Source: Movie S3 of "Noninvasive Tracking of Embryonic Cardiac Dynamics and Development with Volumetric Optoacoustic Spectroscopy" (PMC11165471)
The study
The authors image mouse embryos inside the uterus through the abdomen of pregnant, isoflurane-anaesthetised CD-1 mice, without surgery or added label. Laser pulses are absorbed by tissue and the resulting ultrasound is recorded by a spherical detector array and reconstructed as 3D images. They use it to study embryonic anatomy, heart motion and blood oxygenation.

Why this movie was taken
It compares embryos at different ages. Four panels, left to right, are labelled GD 14.5, 15.5, 16.5 and 17.5 (gestational days); they are probably different embryos, in differing orientations. The colour scale (black, red, yellow, apparently up to white) appears to show optoacoustic signal strength at 800 nm, which reflects total haemoglobin, i.e. blood volume, whatever its oxygenation. Maternal tissue can also give signal. Volumes were acquired at 25 per second; field of view 10 × 10 × 10 mm; scale bar 2 mm. No clock is printed, and playback speed and whether the displayed view or depth changes are not stated.

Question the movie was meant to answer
How do the visible anatomy and the heart's structure and beating compare between embryos of these four ages?

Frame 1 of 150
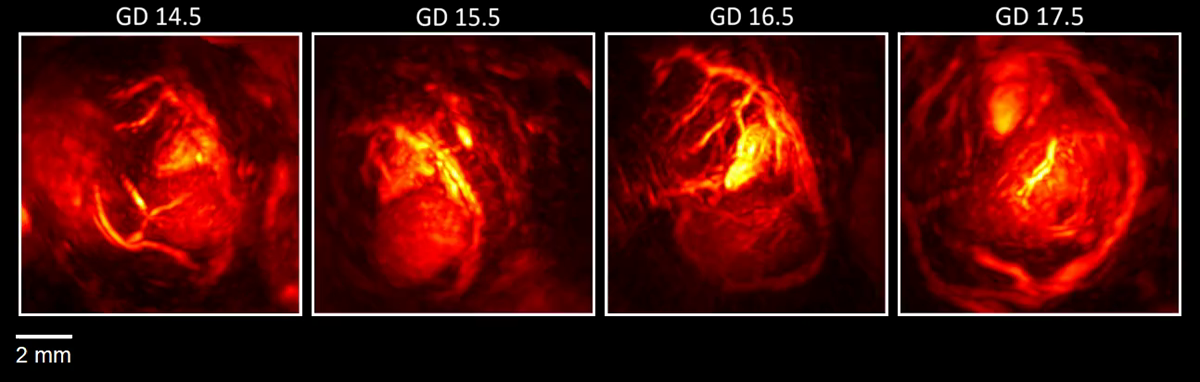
Each panel looks into a living mouse embryo, still in the uterus and fed through its placenta. By these ages the four-chambered heart is normally septated, but its two sides work largely in parallel. Placental blood returns by the umbilical vein through or past the liver, and the foramen ovale and ductus arteriosus divert most flow around the airless lungs. The liver is also the main blood-forming organ, so it is rich in haemoglobin, the absorber that gives contrast here. As the chambers fill and empty, local blood volume should rise and fall, which is how the movie can probe beating at four ages.

This single frame captures blood distribution but no phase of the beat. At GD 14.5 to 16.5, a compact, strongly absorbing region, probably the heart and great vessels, adjoins a broader, weaker, rounded mass that is probably the liver. At GD 14.5, vessels branch and curve beside that mass, perhaps umbilical or vitelline vessels. The GD 16.5 embryo has fine, roughly parallel vessels fanning over the presumed chest, possibly intercostal. At GD 17.5, large vessels encircle a central blood-rich region; they could belong to the yolk sac or uterine wall, and the heart is uncertain. Different orientations mean that these contrasts cannot yet be attributed to age.

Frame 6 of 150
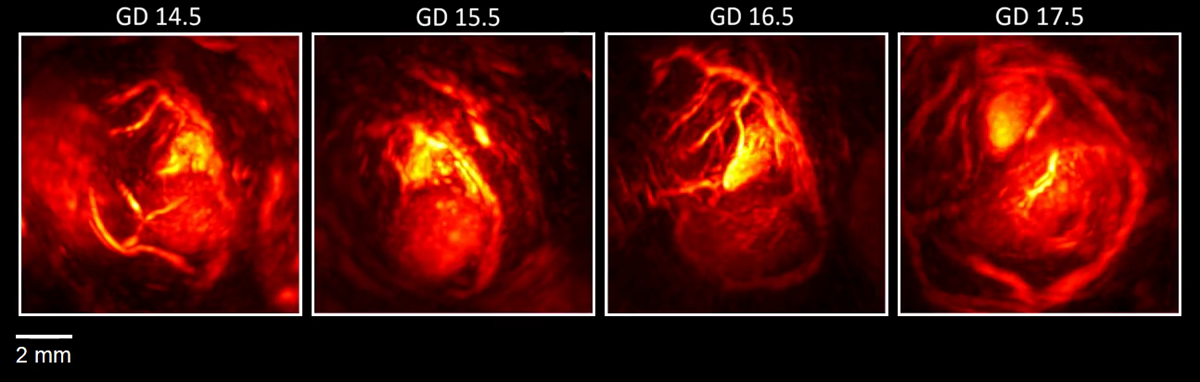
The GD 17.5 heart probably beats by passing blood between two chambers. A compact blood-rich chamber beside the large central mass shrinks and dims over about three frames while a rounded region on its headward side becomes distinct. The chamber then refills as the headward region fades. A ventricle emptying while an atrium fills would explain these opposite changes. I now revise the first note: this patch is the likelier heart, and the central mass with its bright inner vessel may be liver. By the last frame, heart and liver have both moved about 0.5 mm tailward, so part of the chamber's larger final size may be movement. One incomplete cycle gives no rate.

The GD 16.5 heart beats too. A wedge of blood pointing at the liver narrows as a rounder region near the fanning vessels swells, and then the wedge fills again while those vessels stay fixed. They could be ventricle and atrium.

At GD 15.5, heart, liver and paired trunk vessels drift together by about 0.6 mm. The headward part of the heart nevertheless brightens while a band along the liver border fades and the liver keeps its signal, which may be part of a beat. The GD 14.5 blood pool changes only modestly.

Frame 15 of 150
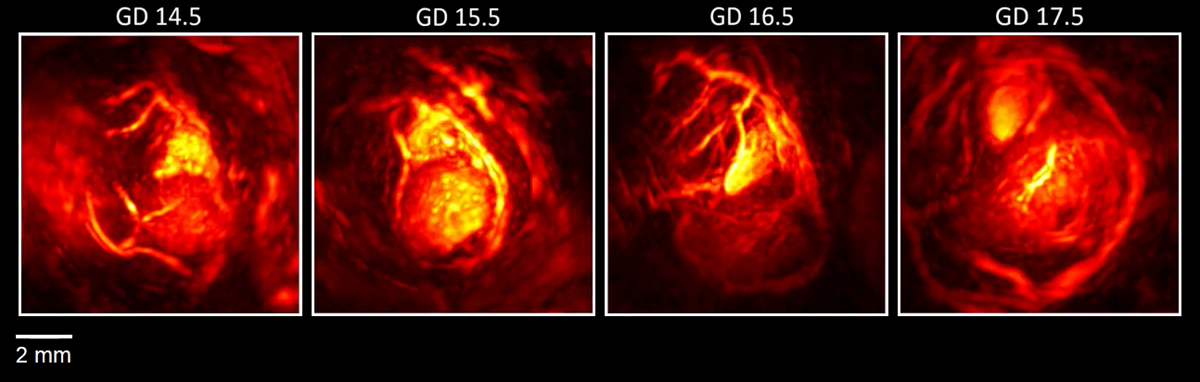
The GD 17.5 embryo is carried tailward and back while its heart keeps beating. Heart, liver and the bright liver vessel move together to more than 1 mm from rest and return most of the way within about three frames, as a maternal breath or embryo movement might carry them. The chamber and a short vessel beside it brighten with the displacement, so that gain need not be filling. During the return, the chamber beside the liver shrinks and the headward one reappears. By the end, with the liver slowing, there is one full patch again, as expected of emptying and refilling.

The GD 16.5 wedge gives way to the rounder region and then fills again, about 0.34 s after it was last full if each frame is one volume. Its fanning vessels shift by less than 0.2 mm.

The GD 14.5 heart beats as well. Its blood pool withdraws from the liver border until compact, leaving a fine vessel visible beside it, and then spreads back. Neighbouring vessels move only about 0.1 mm.

At GD 15.5, the liver brightens strongly and looks speckled as the embryo slides about 0.9 mm headward. Better illumination or focus is likelier than filling sinusoids. Within the heart, the band along the liver border fills as the headward part dims, and then the change reverses, probably a beat.

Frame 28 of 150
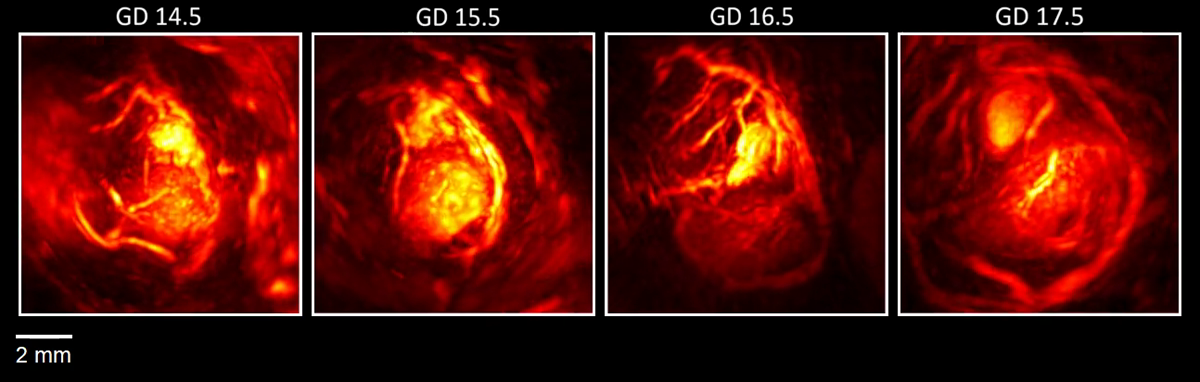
The GD 17.5 heart keeps exchanging blood: the chamber beside the liver shrinks while the headward one appears, and it refills twice, at intervals of about seven frames. The last filling coincides with the start of another tailward shift of heart and liver. The GD 16.5 heart alternates too, from wedge to rounder region, back to wedge, and round again. If each frame is one volume, the cycles last about 0.28 and 0.34 s; single embryos cannot yet show an age trend. The GD 16.5 fanning vessels move briefly by about 0.3 mm and return, a smaller swing than at GD 17.5, perhaps a maternal breath.

The GD 14.5 heart empties and fills in two parts. Its headward region loses signal within two or three frames as the blood pool widens along the liver border. An atrium contracting into a ventricle could do this. The widened pool then withdraws and the headward region recovers. The embryo shifts during that withdrawal, the liver brightens and a fine vessel is unmasked, but the pool's edge also moves relative to its neighbours, so contraction remains likely.

At GD 15.5, the liver stays bright while the embryo continues to slide. The headward part of the heart dims and recovers once, probably another beat.

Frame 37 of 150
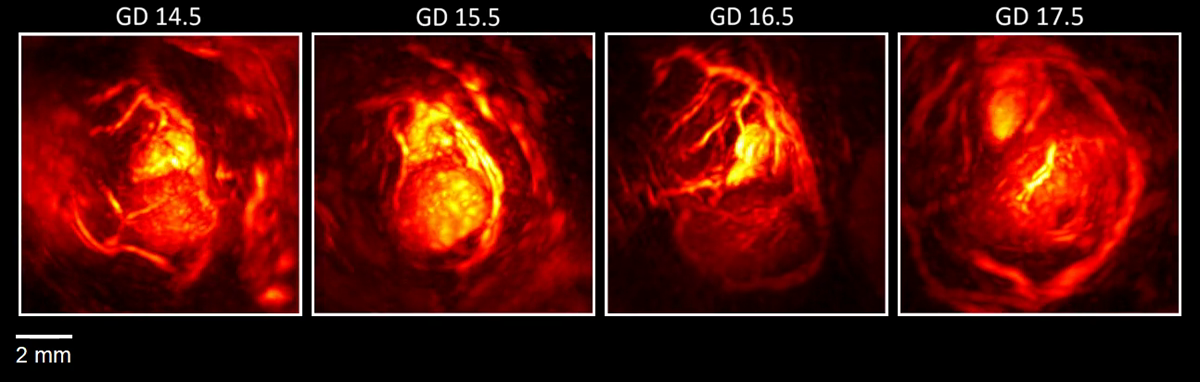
The GD 17.5 heart beats through another swing that carries heart and liver more than 1 mm from rest and back. The chamber beside the liver is full as the swing grows, shrinks while the headward lobe stands out during the return, and refills within a few frames. The short vessel beside it brightens and fades with the displacement, as the heart's surroundings do, so movement into better view explains it better than ejected blood. The chamber is still small when its neighbours are nearly back, so contraction is the better explanation for its emptying.

The GD 16.5 heart passes blood from its rounder region into a fuller wedge and back while the fanning vessels hold still.

At GD 14.5, the pool spreads back along the liver border after its last withdrawal. It widens relative to its neighbouring vessels as well as moving with them, so refilling is likely although the embryo shifts by up to 0.4 mm. Near the end, the headward region dims abruptly while the border region stays wide, which would suit an atrium emptying into a ventricle.

The GD 15.5 heart beats visibly now that its drift has slowed. The headward arc dims while the band along the liver border and a small round spot by the trunk vessels fill, and then the arc recovers.

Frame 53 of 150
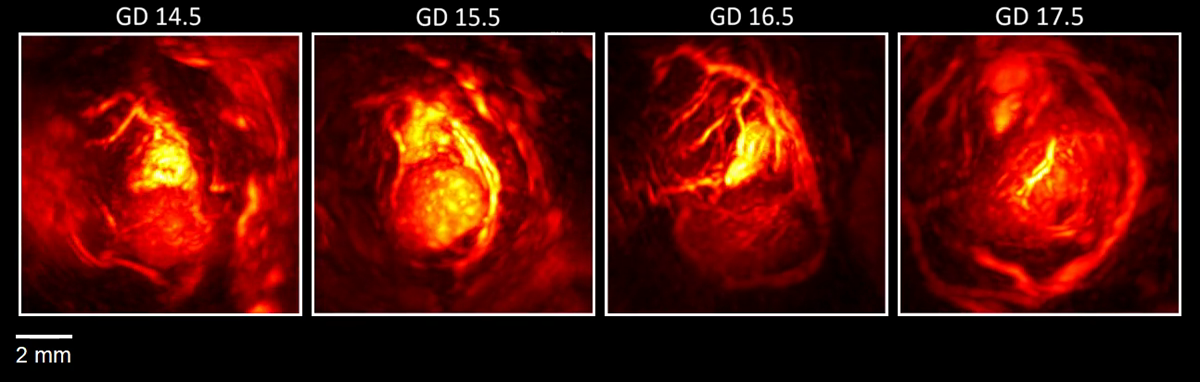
The GD 14.5 heart gives its clearest evidence of beating. Its blood pool brightens, withdraws from the liver border on the side near the branching vessels, then spreads back along it. The vessels above and beside the heart move slowly, without reversing as the pool does, so chamber emptying and refilling are likelier than a breath. The fine vessel beside the liver border shows up as the pool retreats, probably unmasked rather than newly filled. At the end, the headward region dims abruptly while the border region stays wide, as it did about 18 frames earlier. If each frame is one volume, the cycle takes about 0.7 s. The embryo and nearby tissue then shift together and the oblique liver vessel fades, probably through movement.

The GD 17.5 heart alternates between a full chamber beside the liver and two separate lobes, ending in the divided state, while its surroundings are nearly still. The GD 16.5 heart again exchanges blood between wedge and rounder region beneath steady vessels.

The GD 15.5 heart also repeats its cycle. Blood is mostly in the headward arc, shifts into the band along the liver border and the round spot, and returns. The two border fillings in this and the previous interval are about 12 frames apart, roughly 0.5 s.

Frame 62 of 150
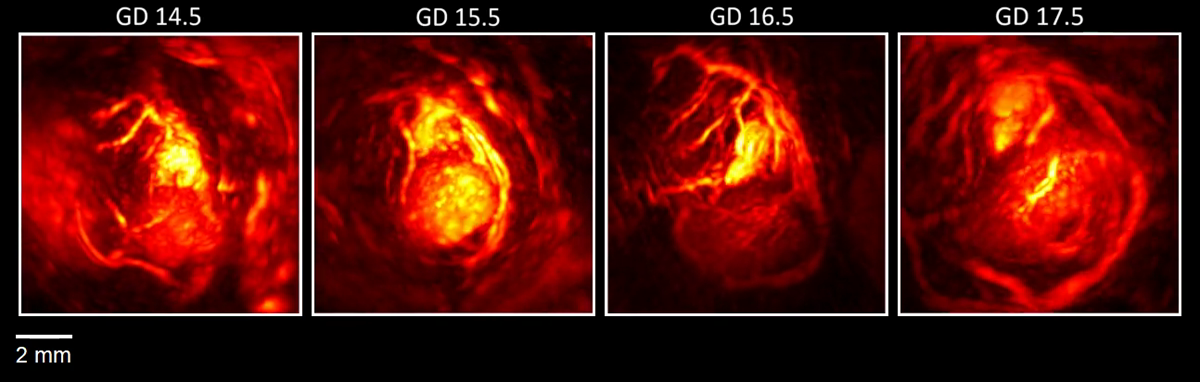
The GD 17.5 heart completes another beat while its surroundings hold nearly still. The chamber beside the liver refills into one bright patch and then shrinks as the headward lobe separates from it. The bright liver vessel hardly moves during this cycle, so blood passing between chambers is the best explanation. At the very end, heart, liver and the bright liver vessel begin to move tailward together, as in a maternal breath or embryo movement. The short vessel beside the heart brightens only as this shift begins, not during the still beat, which again argues against ejected blood.

At GD 14.5, the pool stays wide along the liver border and then withdraws to a compact patch, unmasking the fine vessel again. The embryo drifts by about 0.4 mm meanwhile, but the pool's edge retreats relative to the branching vessels, so this is probably the emptying phase of the slow cycle seen before.

The GD 16.5 heart still exchanges blood between wedge and rounder region beneath steady vessels. At GD 15.5, the band along the liver border fills once as the headward arc dims, about 11 frames after it last did so, and the arc then recovers while the embryo drifts. That repeat supports a beat of roughly 0.45 s.

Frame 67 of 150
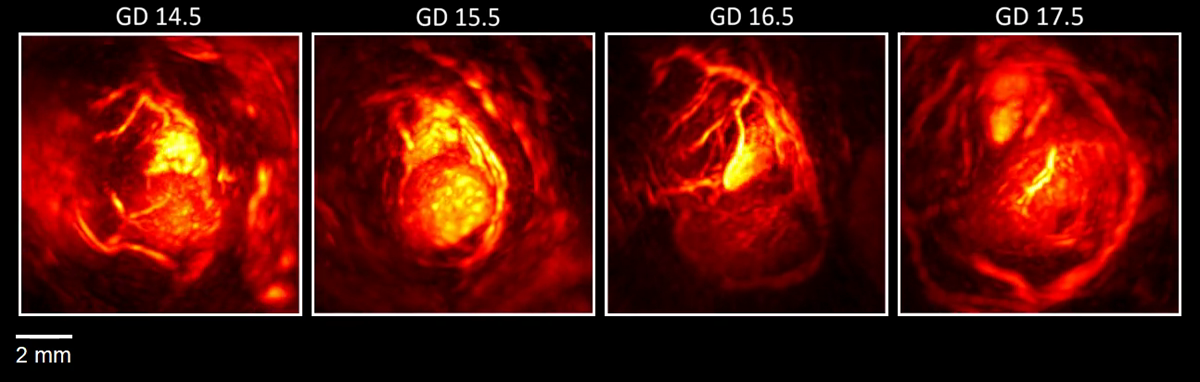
The GD 17.5 heart fills and begins to empty while a brief whole-embryo swing, perhaps a maternal breath, carries it. Its two lobes give way to one enlarged, strongly absorbing chamber as heart and liver reach more than 1 mm from rest together. The chamber then dims and shrinks as they return. Movement probably exaggerates the brightening, but the chamber keeps shrinking when the liver has almost settled, so contraction probably contributes. The short vessel beside the heart brightens and fades with the displacement, which supports movement into view over ejected blood.

The GD 16.5 heart shifts its blood from the rounder region into a bright wedge beneath nearly fixed vessels. One vessel now stands out down to the wedge, probably unmasked as the rounder region empties.

At GD 14.5, the compact pool begins to spread along the liver border again. Heart, liver and outer tissue also move headward by about 0.4 mm, but the pool widens relative to the branching vessels, so the chamber is probably refilling.

The GD 15.5 heart passes blood from its headward arc into the band along the liver border, about ten frames after the last such filling, while the trunk vessels move less than 0.1 mm. Movement is therefore an unlikely cause.

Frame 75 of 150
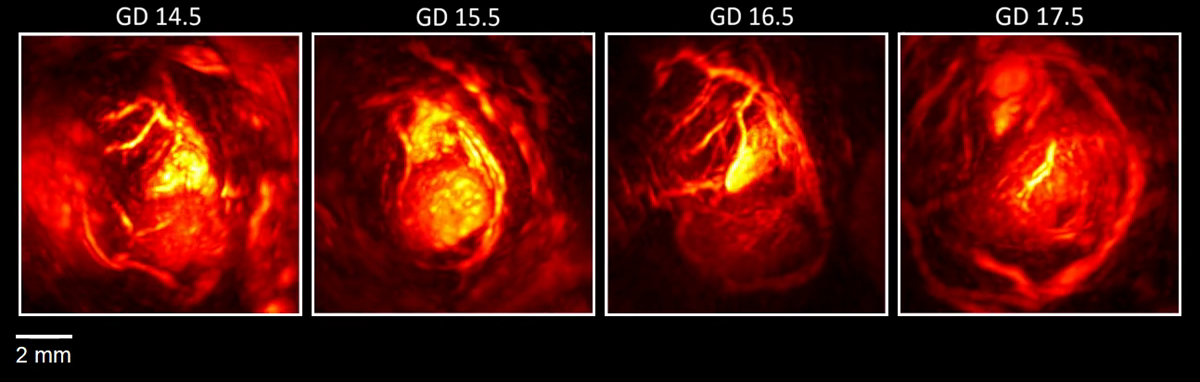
The GD 14.5 heart shows how its two parts work in sequence. The pool first spreads along the liver border; then, within about two frames, its headward region loses signal and the border region broadens further. An atrium emptying into a ventricle would produce this order, and in other mouse fetuses ventricular filling is dominated by atrial contraction (PMC3951091). Heart, liver, branching vessels and outside tissue then shift tailward by more than half a millimetre. The dimmer liver and brighter branching vessels probably come from that movement, but it does not explain the exchange within the heart.

The GD 16.5 heart completes a full exchange: wedge to rounder region, then back. The fanning vessels shift by about 0.3 mm and return within this cycle, a small swing like the one soon after frame 15, but too small to move blood from one end of the heart to the other. The vessel reaching the wedge is hidden while the rounder region is full and stands out again as it empties. The cycle takes about 0.34 s if each frame is one volume.

The GD 17.5 chamber beside the liver dims, refills, then shrinks again as the headward lobe separates, while the liver is nearly still. At GD 15.5, blood returns from the liver-border band to the headward arc, with almost no drift.

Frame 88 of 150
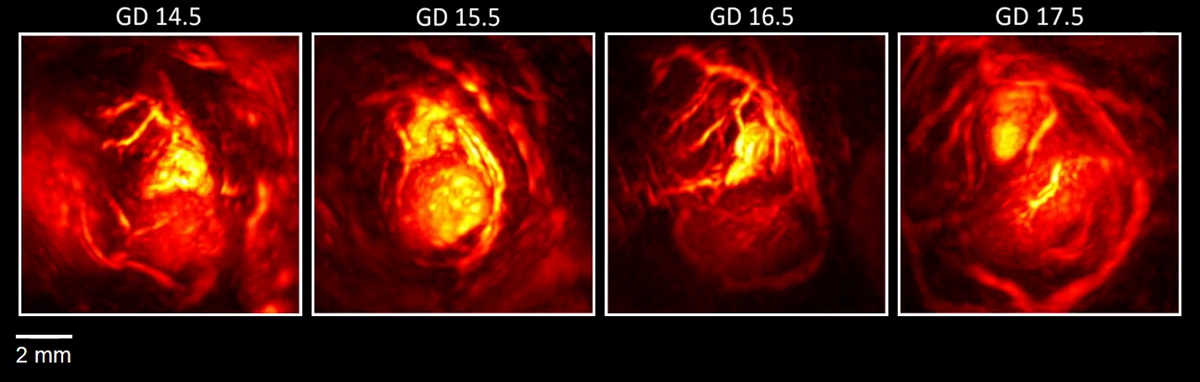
The GD 17.5 heart completes a beat while its surroundings hold still. The two lobes give way to one full chamber beside the liver, which shrinks as the headward lobe returns, then refills. At the end, heart, liver and the bright liver vessel swing tailward together, and the short vessel beside the chamber brightens with them, as before. The last such swing began about 25 frames earlier, roughly 1 s if each frame is one volume. That spacing would suit breathing in an anaesthetised mother and is far slower than the beat, so a maternal breath now looks likelier than embryo movement.

The GD 16.5 heart passes blood from wedge to rounder region, back, and round again beneath steady fanning vessels, in about 0.34 s on the same assumption.

At GD 14.5, the pool withdraws from the liver border to a compact patch and spreads back. The embryo drifts by up to 0.3 mm, but the pool's edge moves relative to the branching vessels, favouring emptying and refilling. At the end the headward region starts to dim while the border stays wide.

The GD 15.5 heart beats clearly with little drift. The headward arc dims as the liver-border band and the round spot fill, about 11 frames after the previous filling, and then the arc becomes full again.

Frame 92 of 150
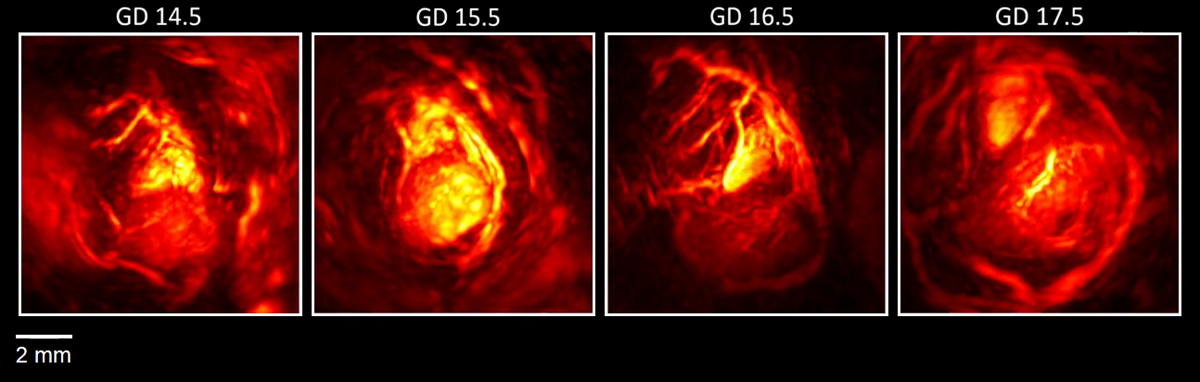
The GD 17.5 heart keeps beating through what is probably a maternal breath. Heart, liver and the bright liver vessel reach their farthest position, more than 1 mm from rest, and come most of the way back within about three frames. Two lobes are distinct at the peak, and the chamber beside the liver shrinks and dims on the return. It then merges into one larger chamber while the liver is slowing, so the change of form is probably refilling. The initial brightening of heart and surroundings together is better explained by movement. The short vessel beside the chamber brightens with the swing and fades on the return, again arguing against ejected blood.

The GD 16.5 heart returns its blood to a bright wedge, and the vessel reaching it is unmasked again beneath steady fanning vessels.

At GD 14.5, the headward region loses signal within a frame or two while the pool stays wide along the liver border, and then begins to recover. This is the same abrupt step seen about 18 frames earlier, perhaps atrial emptying. The branching vessels and outer tissue drift about 0.4 mm as a whole, which cannot explain opposite behaviour of two parts of the heart.

At GD 15.5, the liver-border band fills as the headward arc dims, and the arc starts to recover.

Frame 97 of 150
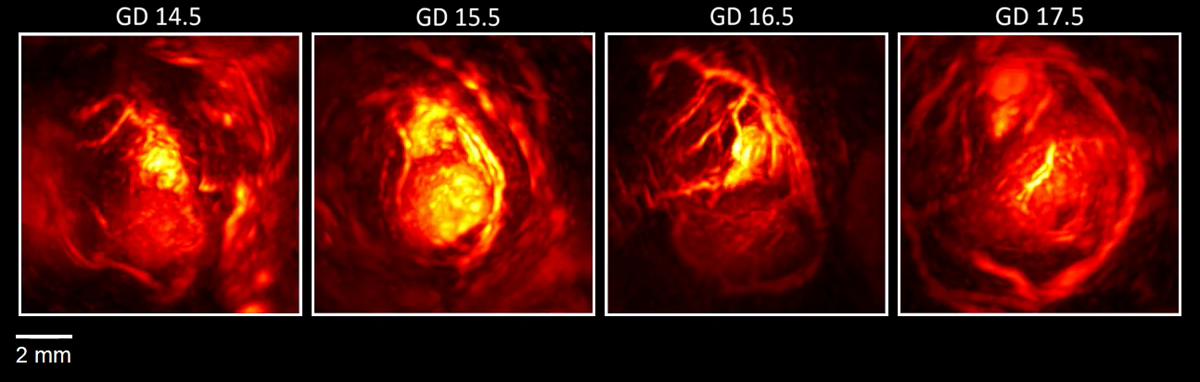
The GD 14.5 heart gives some of its strongest evidence of emptying: its blood pool briefly brightens, then steadily withdraws from the liver border on the side of the branching vessels until it is narrow and compact. The branching vessels, the liver and tissue outside the embryo all drift the same way meanwhile, by about half a millimetre, but the pool's edge retreats in the opposite direction. A shared shift, as from a maternal breath, cannot produce that relative motion, so contraction is the better explanation. The headward region gains signal as the border region loses it, as expected if an atrium refills during ventricular emptying. Fading of the oblique liver vessel may still come from the drift.

The GD 17.5 chamber beside the liver stays full and then, within about three frames, shrinks as the headward lobe separates from it, while the liver vessel barely moves, as expected of ejection between breaths. The GD 16.5 heart passes blood from the wedge to the rounder region beneath steady fanning vessels, as in earlier cycles. The GD 15.5 headward arc refills and then stays full, the long phase of the cycle seen in earlier beats.

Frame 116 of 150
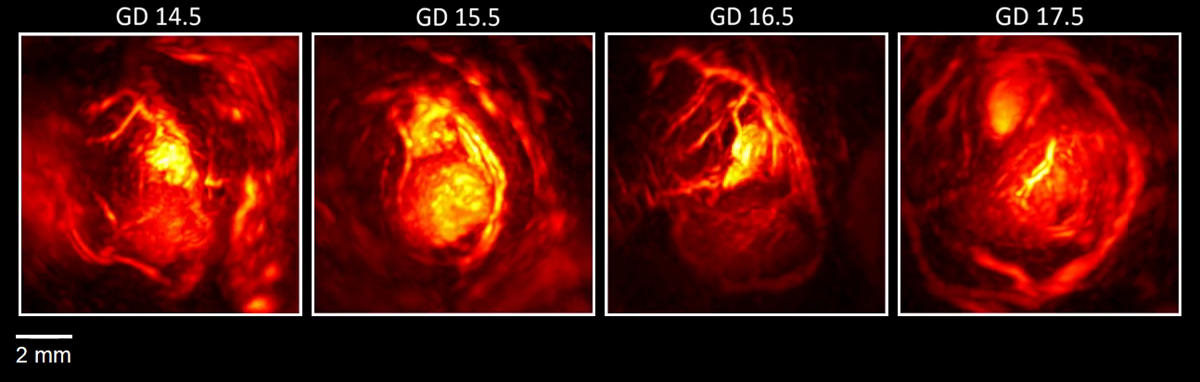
The GD 14.5 heart completes a fill-and-empty cycle. Its pool, left compact by the last contraction, extends back along the liver border; the headward region then dims within two frames as the border region broadens, perhaps atrial emptying. The branching vessels move back by about 0.35 mm over this time and the oblique liver vessel returns, so movement overlies the filling. Once those vessels have settled, the widened pool withdraws into a compact patch and the headward region brightens, probably through myocardium squeezing blood from the border chamber. The compact state recurs about 15 frames after the last, roughly 0.6 s if each frame is one volume.

The GD 17.5 heart alternates between a full chamber beside the liver and two lobes, filling three times about 0.3 s apart, while the liver is almost still. This stretch shows the two parts best: the headward lobe is large when the other is small and disappears when it is full. No whole-embryo swing occurs, although one was roughly due, so regular maternal breathing is less certain.

The GD 16.5 heart continues its exchange beneath steady vessels. The GD 15.5 heart fills its liver-border band twice, about 0.45 s apart, each time as the headward arc dims. Its liver dims slightly.

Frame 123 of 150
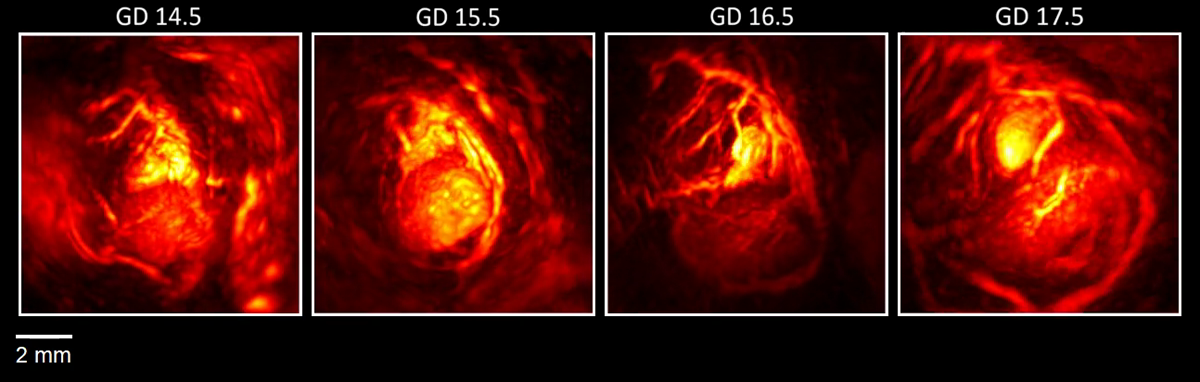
The GD 17.5 heart beats once and is then carried into another swing. The chamber beside the liver shrinks and the headward lobe separates while the surroundings are still, which fits contraction. Its refilling overlaps the start of the swing, in which heart, liver and the bright liver vessel move more than 1 mm tailward together. The short vessel beside it reappears and the chamber brightens further, so movement probably explains much of the final signal. The swing I thought missing therefore came late, peaking about 34 frames after the last rather than 26. A maternal breath remains plausible, but embryo movement is not excluded.

At GD 14.5, the compact pool spreads back along the liver border beneath almost fixed branching vessels. The headward region dims within about two frames as the border region widens, so blood is probably passing from one chamber to the other.

The GD 16.5 heart passes blood into the wedge and back to the rounder region. At GD 15.5, the headward arc stays full and then dims at the end while the band along the liver border fills. The trunk vessels shift only about 0.2 mm over the interval, so this late change is better explained by the beat than by movement.

